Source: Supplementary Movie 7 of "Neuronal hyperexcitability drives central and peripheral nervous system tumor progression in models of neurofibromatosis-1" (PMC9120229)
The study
The authors culture neurons from mice carrying different germline Nf1 mutations, record their activity with multi-electrode arrays and calcium imaging, and test how drugs acting on sodium channels, HCN channels or RAS affect it.

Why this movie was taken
It is the 'after' recording of a before/after pair (the 'before' is Supplementary Movie 6). The cells are primary retinal ganglion cell (RGC) neuron cultures from postnatal day 4-10 Nf1+/neo mice (one Nf1 copy inactivated by a neomycin cassette), imaged after 10 days on coated 96-well plates and treated with lamotrigine (200 µM), used here as an HCN channel agonist. Cells are loaded with the calcium dye Fluo-8 (shown in grey, brighter when calcium rises). Single panel, wide-field imaging with a x10 objective. The methods give 15 Hz acquisition and a 1 x 1 mm field at 2048 x 2048 pixels; this file is 300 x 300 pixels with 300 frames, no clock and no scale bar, so its real frame interval and scale are unsure.

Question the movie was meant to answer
What calcium activity do Nf1+/neo RGC neurons show after lamotrigine treatment?

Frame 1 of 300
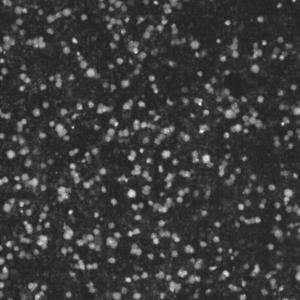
These Nf1+/neo retinal ganglion cells have been dissociated from the retina and regrown for ten days, so any activity here comes from the neurons and the connections they have made in the dish. When such a neuron fires, depolarisation opens voltage-gated calcium channels, calcium enters, and Fluo-8 brightens, then dims over a second or more as pumps and exchangers clear the calcium. The dye therefore reports bursts better than single spikes.

Neurofibromin normally restrains RAS, and losing one Nf1 copy can raise neuronal excitability. HCN channels carry a current that opens on hyperpolarisation; their opening lowers membrane resistance, so inputs depolarise the cell less. Lamotrigine should strengthen that brake, though it also blocks sodium channels, so quiet cells alone would not identify the target.

The drug is already present. The culture is dense, with round somata lying singly, in short chains and in small clumps; the faint grain between them may be unresolved neurites. Most somata show similar, moderate fluorescence, and a few are much brighter. Those could be firing, but could equally be thicker, more heavily loaded or unhealthy cells with high resting calcium. One frame gives a baseline, not a firing rate; only brightening and decay over time will reveal activity.

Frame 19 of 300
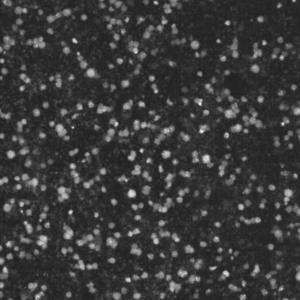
Nearly all the neurons stay at resting calcium over this stretch, but one is failing. The end soma of a short row of three dim cells fades steadily and has lost about two-fifths of its signal above background by now, while the two cells beside it hold their level. Its fading speeds up rather than slows, which does not fit the tail of a burst, where calcium clearance is fastest at first. The cell is probably leaking dye through a damaged membrane, though a fall in calcium or movement out of focus is possible.

No other soma or cluster shows a clear rise and decay, and there is no shared brightening across neighbouring cells, which a synchronised network burst would produce.

The few brightest somata hold their level throughout. A cell caught just after a burst should have begun to dim as its calcium was cleared, so their brightness more probably reflects steady dye loading, cell thickness or raised resting calcium than firing. That inference is limited, because 18 frame steps last only about 1.2 s if the 15 Hz rate applies to this file.

This quiet fits lamotrigine damping excitability through HCN or sodium channels, but it could equally be an ordinary gap between bursts, and isolated single spikes may pass undetected.

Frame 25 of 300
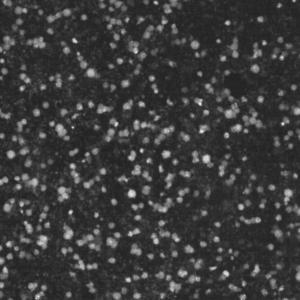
Most neurons remain at resting calcium, while the failing cell at the end of the short row keeps dimming and has now lost more than half of its signal. Its two neighbours in the row do not change, so whatever is happening to it is confined to that cell and is not a network event.

Across these six frame steps, no soma brightens and then decays, and the brightest cells, including the large one beside a small cluster near the middle of the culture, hold their level. A burst usually lifts Fluo-8 within a few tenths of a second, so a strong onset could have shown even in this short window (about 0.4 s if 15 Hz applies). None appears among the several hundred cells in view, and touching somata in chains and clumps do not rise together either.

The steady bright cells lend a little more support to uneven dye loading or raised resting calcium over recent firing. The quiet still fits damped excitability under lamotrigine, but so short a stretch cannot separate that from a pause between bursts, and this small, compressed file could hide weak transients.

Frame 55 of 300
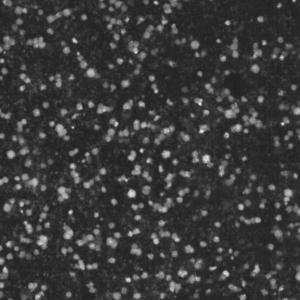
The failing neuron at the end of the short row has faded into the background, while the rest of the culture sits at resting calcium. It lost its signal over roughly 2 to 3 s and it did not brighten first, which fits loss of dye through a ruptured membrane better than the end of a burst, because a cell returning to rest should stay as visible as its resting neighbours. A dead-cell stain would be needed to confirm that it died.

Over these 30 frame steps (about 2 s if 15 Hz applies) no soma shows a rise and decay above the flicker, and cells touching in clumps and chains show no shared brightening. A burst-evoked Fluo-8 transient usually outlasts a few tenths of a second, so a strong one should have been caught here.

The brightest somata have now held their level for roughly 3.6 s since the start. That is longer than calcium clearance after a single burst usually takes, so heavy dye loading, cell thickness or steadily raised calcium is now the better explanation; sustained firing is less likely but not excluded.

The lengthening quiet is what reduced excitability under lamotrigine would produce, probably through less spiking and so less calcium entry. Slow network bursting with long pauses remains possible, and comparison with the untreated recording is needed before the silence can be credited to the drug.

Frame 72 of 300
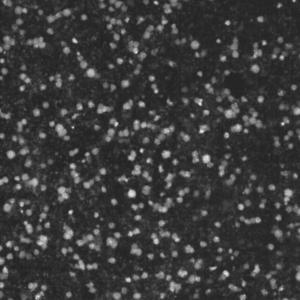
The neurons did not visibly change: across these 17 frame steps (about 1.1 s if 15 Hz applies), no soma brightens and decays beyond the flicker, and the brightest cells and the touching chains and clumps all hold their level.

What this adds is a limit on independent firing. If the several hundred cells burst on their own, even once every ten seconds or so each, many transients should have appeared during the roughly 4.7 s watched so far. None has, so frequent, uncoordinated bursting across the culture now looks unlikely. Two readings remain: most cells are held below burst threshold, as lamotrigine acting on HCN or sodium channels could do, or they burst together and rarely, with this stretch falling in a pause. Sparse single spikes, whose small calcium entry Fluo-8 may not resolve here, and cells too unhealthy to fire also remain possible.

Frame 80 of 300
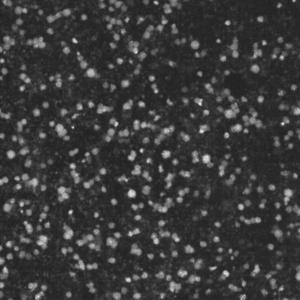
The neurons did not visibly change: over these eight frame steps (about 0.5 s if 15 Hz applies), no soma brightens and decays beyond the flicker, and neither the clumped cells nor their single neighbours rise together. The interval is too short to change the estimate of burst rate by much.

Apart from the one cell that faded away early on, the somata also show almost no slow drift in brightness since the first frame, about 1% in 5.3 s, as little as mild bleaching would cause. Calcium entry and removal therefore seem roughly balanced in most cells, with no sign of a spreading calcium overload such as acute drug toxicity might cause. Steady dye is not proof of health, though, because cells damaged before recording could also look constant, and the lost cell suggests that some are fragile. Quiet but viable neurons, held below burst threshold by lamotrigine, remain a reasonable guess, as does a pause between rare network bursts.

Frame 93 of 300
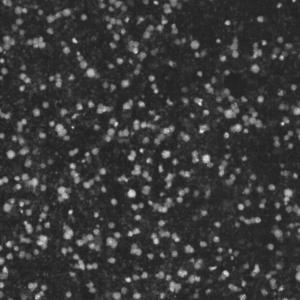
The neurons did not visibly change: across these 13 frame steps (about 0.9 s if 15 Hz applies), calcium stays at rest in single somata, chains and clumps alike, and no cell brightens and decays beyond the flicker. The quiet now spans roughly 6.1 s.

A broader, fainter body beside one of the clumps also holds its level. It could be a flattened non-neuronal cell, such as a glial cell carried over from the retina, or a neuron out of focus. If it is glial, its steadiness says little about the drug, because glial calcium signals arise mostly from internal stores and usually unfold over many seconds.

For the neurons, the continued silence still fits lamotrigine holding them below burst threshold. It does not yet rule out rare network bursts, since spontaneous bursts in developing retina and in many neuronal cultures can be tens of seconds or more apart.

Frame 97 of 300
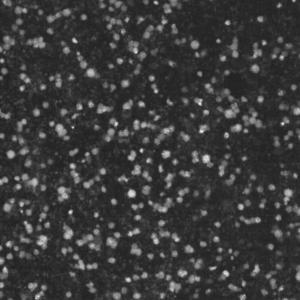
The neurons did not visibly change: over these four frame steps (about 0.3 s if 15 Hz applies), calcium stays at rest in single somata, chains and clumps, and no cell brightens beyond the flicker. The brightest round soma near the middle of the culture also holds its level, as does the small bright cell among dimmer neighbours.

So short a window could catch the fast rise of a burst, when voltage-gated channels let calcium in, but not its slower clearance. The absence of even a rise means that no strong burst began here, in one cell or across the network. It extends the silence to about 6.4 s without changing the balance between the explanations: lamotrigine probably holding cells below burst threshold, a pause between rare network bursts, or cells unable to fire.

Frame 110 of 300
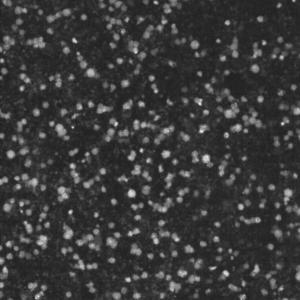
The neurons did not visibly change: over these 13 frame steps (about 0.9 s if 15 Hz applies), no soma brightens and decays beyond the flicker, and touching cells show no shared rise. The broad, faint body beside a clump varies slightly in texture, but not enough to count as a calcium signal in a file this compressed.

The silence now spans about 7.3 s, which argues against network bursts arriving every second or two, though not against rarer ones. Another contributor is possible besides lamotrigine. In the intact retina at this age, waves of ganglion cell bursting are driven largely by cholinergic amacrine cells and later by glutamate from bipolar cells. If few of those partners survived in this culture, the ganglion cells would depend on their own excitability, and a drug that lowers it could silence them easily. The cell types present cannot be identified here.

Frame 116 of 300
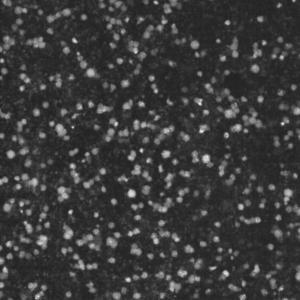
The neurons did not visibly change: over these six frame steps (about 0.4 s if 15 Hz applies), no soma in the clumps, in the chains or standing alone brightens beyond the flicker. Slight changes in the grain between cells do not travel along any process or match a rise in a nearby soma, so they are better read as compression than as calcium entering neurites.

The silence now spans about 7.7 s. It still cannot show which lamotrigine target matters. In other neurons, the drug binds sodium channels most tightly when they are inactivated, so it tends to cut sustained firing more than an isolated spike. Stronger HCN current would instead make it harder for inputs to bring the cell to threshold. Either action could remove the bursts that Fluo-8 reports best while leaving some single spikes unseen, so quiet dye here does not prove electrical silence.

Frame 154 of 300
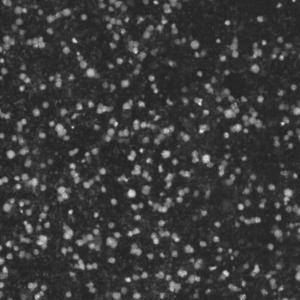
The neurons stay at resting calcium through this longer stretch of 38 frame steps (about 2.5 s if 15 Hz applies). No soma brightens and decays beyond the flicker, alone or with its neighbours, although most strong burst transients would have left a visible rise or decaying tail in this time.

The silence now covers about 10.2 s, half the recording, so regular network bursts every ten seconds or less look unlikely; slower ones remain possible. The somata also keep their dye and stay in place, except for the one that faded in the first few seconds. Since ruptured cells lose free dye, most membranes are probably intact, which weakens the idea of widespread cell death without proving the neurons can fire.

At 200 µM, lamotrigine probably also acts beyond HCN channels. In hippocampal neurons, 50 µM still reduced spike output when HCN channels were blocked (PMC8705017), so sodium channel block may add to any HCN effect, and this recording cannot separate the two.

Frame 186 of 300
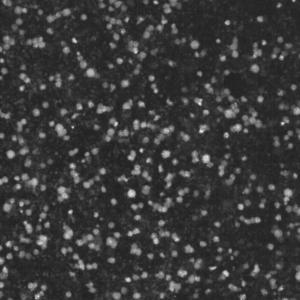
The neurons did not visibly change: over these 32 frame steps (about 2.1 s if 15 Hz applies), calcium stays at rest, and no soma in the clumps, in the chains or standing alone brightens and decays beyond the flicker.

The silence now spans about 12.3 s. If roughly 300 neurons are in view and fire independently, that is over an hour of combined cell time without a clear burst. The average cell would then burst less than about once in twenty minutes, so strong independent bursting must be very rare or confined to few cells. The estimate covers only transients large enough to see in this small file, and it does not apply to synchronised bursts, because a connected network behaves more like one unit that has been watched for 12 s. Lamotrigine probably holding cells below burst threshold remains a good fit, but a long network pause, or cells that were already quiet before treatment, would look the same.

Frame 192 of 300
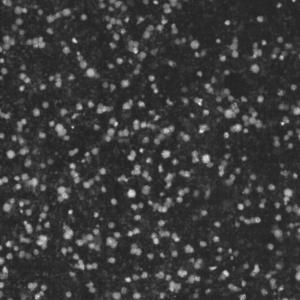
The neurons did not visibly change: over these six frame steps (about 0.4 s if 15 Hz applies), calcium stays at rest in single somata, chains and clumps, and no cell begins the fast rise that a burst would produce. The soma at the end of one short chain looks more sharply outlined, but it does not clearly brighten and its neighbours do not follow, so this is better read as compression than as calcium entry.

The silence now spans about 12.7 s. That chain is a useful check, because touching neurons that shared strong synaptic or electrical coupling would be expected to rise together if one burst. With no cell bursting, though, the movie cannot show whether such coupling exists. Lamotrigine probably reducing excitability remains a good fit, alongside a long network pause or cells already quiet before treatment.

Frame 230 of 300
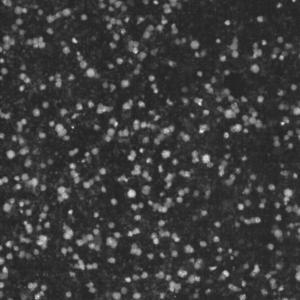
A second neuron begins to fail. The faint soma at one end of a short chain starts to dim about 12 frame steps before the end of this stretch and has lost more than a third of its signal above background, without brightening first. The soma it touches does not change. Like the cell that faded early in the recording, it is probably losing dye through a damaged membrane, though a fall in calcium or movement out of focus could look similar at first.

The other neurons stay at resting calcium: over these 38 frame steps (about 2.5 s if 15 Hz applies), no cell brightens and decays beyond the flicker. The silence now spans about 15.3 s, which makes regular network bursts at that interval or shorter unlikely, though slower ones remain possible.

The dye reports calcium entry rather than voltage, which leaves one further explanation. In other neurons, lamotrigine also reduces current through some voltage-gated calcium channels. At 200 µM that could shrink the calcium signal of any spikes that persist, so part of the quiet might come from weaker coupling between firing and calcium entry. Reduced firing through HCN or sodium channels remains the simpler guess; electrical recording under the same drug, such as the study's multi-electrode arrays, could separate the two.

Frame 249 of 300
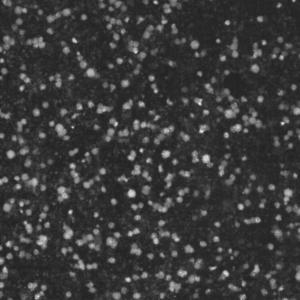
The faint neuron at the end of the short chain all but disappears, having lost most of its signal by now, while the soma it touches keeps its level. A cell whose calcium simply returned to rest should remain as visible as its resting neighbours, so loss of dye through a ruptured membrane is more likely. Near the end of the stretch, a bright neuron in a curved clump near the middle of the culture also begins to dim, so far by only a few per cent.

No cell brightens and decays beyond the flicker over these 19 frame steps (about 1.3 s if 15 Hz applies). The silence now spans about 16.5 s, with the same explanations open: lamotrigine probably holding cells below burst threshold, a long network pause, or cells already quiet before treatment.

If the drug is responsible, the quiet could matter beyond the neurons themselves. In other work on Nf1-mutant mice, neuronal activity promotes the release of growth signals that support optic glioma, including neuroligin-3 shed from oligodendrocyte precursors and midkine from neurons (PMC11157622). Less bursting, and so less calcium entry, might reduce such activity-dependent output. That is a guess here, because Fluo-8 reports calcium and not secretion, and no tumour cells are described in this culture.

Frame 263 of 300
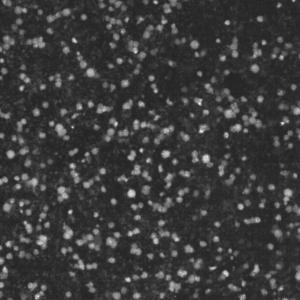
The bright neuron in the central clump is now clearly failing: it loses about a third of its signal above background by the end of this stretch, without having brightened first, while the cells touching it hold their level. Dye leaking from a damaged membrane is the likeliest cause, and it stays confined to that cell. The faint soma at the chain end has sunk almost to background.

No cell brightens and decays beyond the flicker over these 14 frame steps (about 0.9 s if 15 Hz applies), so the absence of bursts now spans about 17.5 s.

HCN channels can act in two directions, which earlier notes simplified by calling them a brake. Their current is inward and nudges the resting potential toward threshold, yet the open channels also leak, so that each input moves the voltage less. In hippocampal neurons, lamotrigine did depolarise cells slightly through HCN channels while still lowering their spike output (PMC8705017). If it is opening HCN channels here, the lack of bursts suggests that any depolarisation does not push these cells into repeated firing, perhaps helped by sodium channels that inactivate at the more depolarised potential or are blocked by the drug. Fluo-8 does not report voltage, so this remains a guess, and a long network pause or already quiet cells would look the same.

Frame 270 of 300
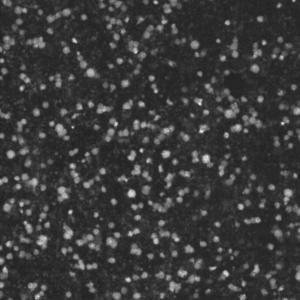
The bright neuron in the central clump continues to fade and has now lost nearly half of its signal, while its neighbours in the clump stay steady. Calcium or dye leaving this cell is therefore not being passed on as a visible calcium rise next door.

Elsewhere calcium stays at rest in single somata, chains and clumps alike, and no cell begins the fast rise of a burst over these seven frame steps (about 0.5 s if 15 Hz applies). The absence of bursts now spans about 17.9 s.

If lamotrigine is responsible, it may be acting close to the Nf1 defect itself. In other work on Nf1-mutant mice, loss of neurofibromin function weakens HCN1 channels in inhibitory interneurons and makes them more active, and lamotrigine restores HCN1 function (PMC11875526). The drug could similarly restore a weakened HCN current in these ganglion cells without changing RAS signalling. That is a guess, because sodium channel block would give the same quiet whatever the genotype, and a long network pause or already quiet cells remain possible.

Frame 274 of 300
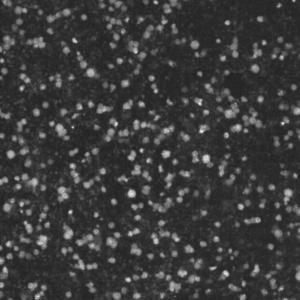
The neuron in the central clump fades a little further and has lost about half of its signal, with no response in the cells around it. Otherwise the culture did not visibly change: over these four frame steps (about 0.3 s if 15 Hz applies), no cell begins the fast rise of a burst. The sharper rim on the soma at the end of the short chain comes and goes from frame to frame, so it is not calcium entry. The absence of bursts now spans about 18.2 s.

The brightest somata still hold their level. Sustained firing was left open as a cause, but it would probably have wavered over this time, and it is the kind of firing that lamotrigine's use-dependent sodium channel block suppresses best in other neurons. Heavy dye loading, cell thickness or raised resting calcium in stressed cells is therefore more likely. Lamotrigine holding the rest below burst threshold remains a good guess, alongside a long network pause or already quiet cells.

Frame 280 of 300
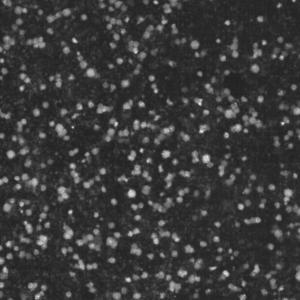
The neuron in the central clump goes on losing signal and now has well under half of what it had, while the cells touching it remain steady. Its fading is slowing, as expected if dye is draining from one cell down a shrinking gradient.

Elsewhere calcium stays at rest: over these six frame steps (about 0.4 s if 15 Hz applies), no cell begins the fast rise of a burst. The brightest soma near the middle of the culture varies slightly in texture but returns to the same level within a frame or two, too briefly for calcium entry and clearance. The absence of bursts now spans about 18.6 s.

The steady dye in the other cells shows that calcium is not changing much, but not how high it sits, because Fluo-8 brightness also depends on how much dye each cell took up. If lamotrigine had slightly raised resting calcium, for example by depolarising cells through HCN channels before recording, this movie alone would not reveal it. Lamotrigine holding cells below burst threshold remains a good guess, alongside a long network pause or already quiet cells.

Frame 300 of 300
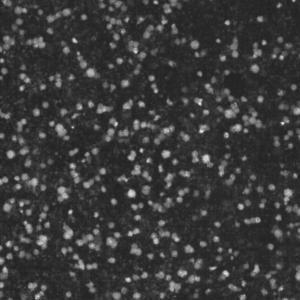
Most neurons end the recording as they began, at resting calcium: over these last 20 frame steps (about 1.3 s if 15 Hz applies), no soma brightens and decays beyond the flicker, whether in clumps, in chains or alone. The exception is the neuron in the central clump, which fades further and has now lost roughly three-quarters of its signal. It is the third cell to do so, after the end cell of the short row and the faint soma of the chain. None brightened before fading or recovered, so probable membrane rupture fits better than the end of a burst.

In answer to the movie's question, these Nf1+/neo neurons show no resolvable calcium transients for about 20 s under lamotrigine, either singly or together. Frequent independent bursting is therefore unlikely, and so are network bursts recurring within that time. In the untreated recording, which covers nearly the same field, at least a dozen small, mostly dim bodies brightened and decayed, while most bright somata were already quiet. The drug therefore probably silenced that active minority, through HCN channels, sodium channels or both. A vehicle control and recovery after washout would help separate reversible silencing from a change over time or lost viability.

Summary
When a retinal ganglion cell bursts, voltage-gated channels admit calcium and Fluo-8 brightens, then dims as pumps and exchangers clear it. Losing one Nf1 copy can raise neuronal excitability. Lamotrigine should oppose this by opening HCN channels, whose leak makes inputs less effective; at 200 µM it probably also blocks sodium channels.

These Nf1+/neo neurons stayed near resting calcium from frame 1 to frame 300, about 20 s if 15 Hz applies. Among nearly 400 somata followed through every frame, none rose and decayed by more than about 3%, and neither neighbouring cells nor the whole culture brightened together. The typical soma dimmed by only 2 to 3%, as mild bleaching would cause. The brightest somata held their level, so dye loading, cell thickness or raised resting calcium explains them better than firing.

Three cells did change, all by fading without recovery: the end cell of a short row (mostly within frames 1 to 40), the faint soma at one end of a short chain (about frames 218 to 254), and a bright soma in a central clump (from about frame 245 to the end). Each faded over a few seconds, did not brighten first, and left its neighbours unchanged. Dye loss through a ruptured membrane is the likeliest cause. Most cells kept their dye and position, so widespread rupture is unlikely.

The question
After lamotrigine, these neurons show no resolvable calcium transients, single or synchronised. Transients of 5% or more lasting about a second would almost always have been found in the somata followed. Frequent strong bursting is therefore unlikely, as are network bursts recurring within 20 s; single spikes, transients in cells too dim to follow, and slower network rhythms remain possible.

The untreated recording (Supplementary Movie 6) covers nearly the same field. There, at least a dozen small, mostly dim bodies brightened and decayed, one of them repeatedly, and none of the matching places did so here. Most bright somata were quiet in both recordings, so their silence cannot be credited to the drug. The pair fits lamotrigine silencing an active minority, but it cannot show through which channel, or exclude a change over time. That needs a vehicle control, washout, and stimulation to show that the cells can still respond.

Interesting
1. Three cells lose their signal for good. The fading is certain; its cause is not. A viability dye such as propidium iodide would test rupture. It is not clearly a lamotrigine effect: no comparable abrupt loss was found in the untreated recording of this field, but one cell faded similarly in the TTX-treated recording and another in a different untreated Nf1+/neo recording. A vehicle-treated series would test whether lamotrigine, handling or illumination raises the rate.

2. A few somata stay much brighter throughout. That steadiness is fairly certain, but its cause is not. A ratiometric dye such as Fura-2 would separate raised resting calcium from dye loading, and a death marker would identify stressed cells.

3. A broad, faint body beside a clump may be a flattened glial cell, which could buffer potassium or take up transmitter and so affect neuronal excitability. Confidence is low; it could be an out-of-focus clump. Staining for RBPMS (ganglion cells), GFAP and glutamine synthetase (glia) would identify it.

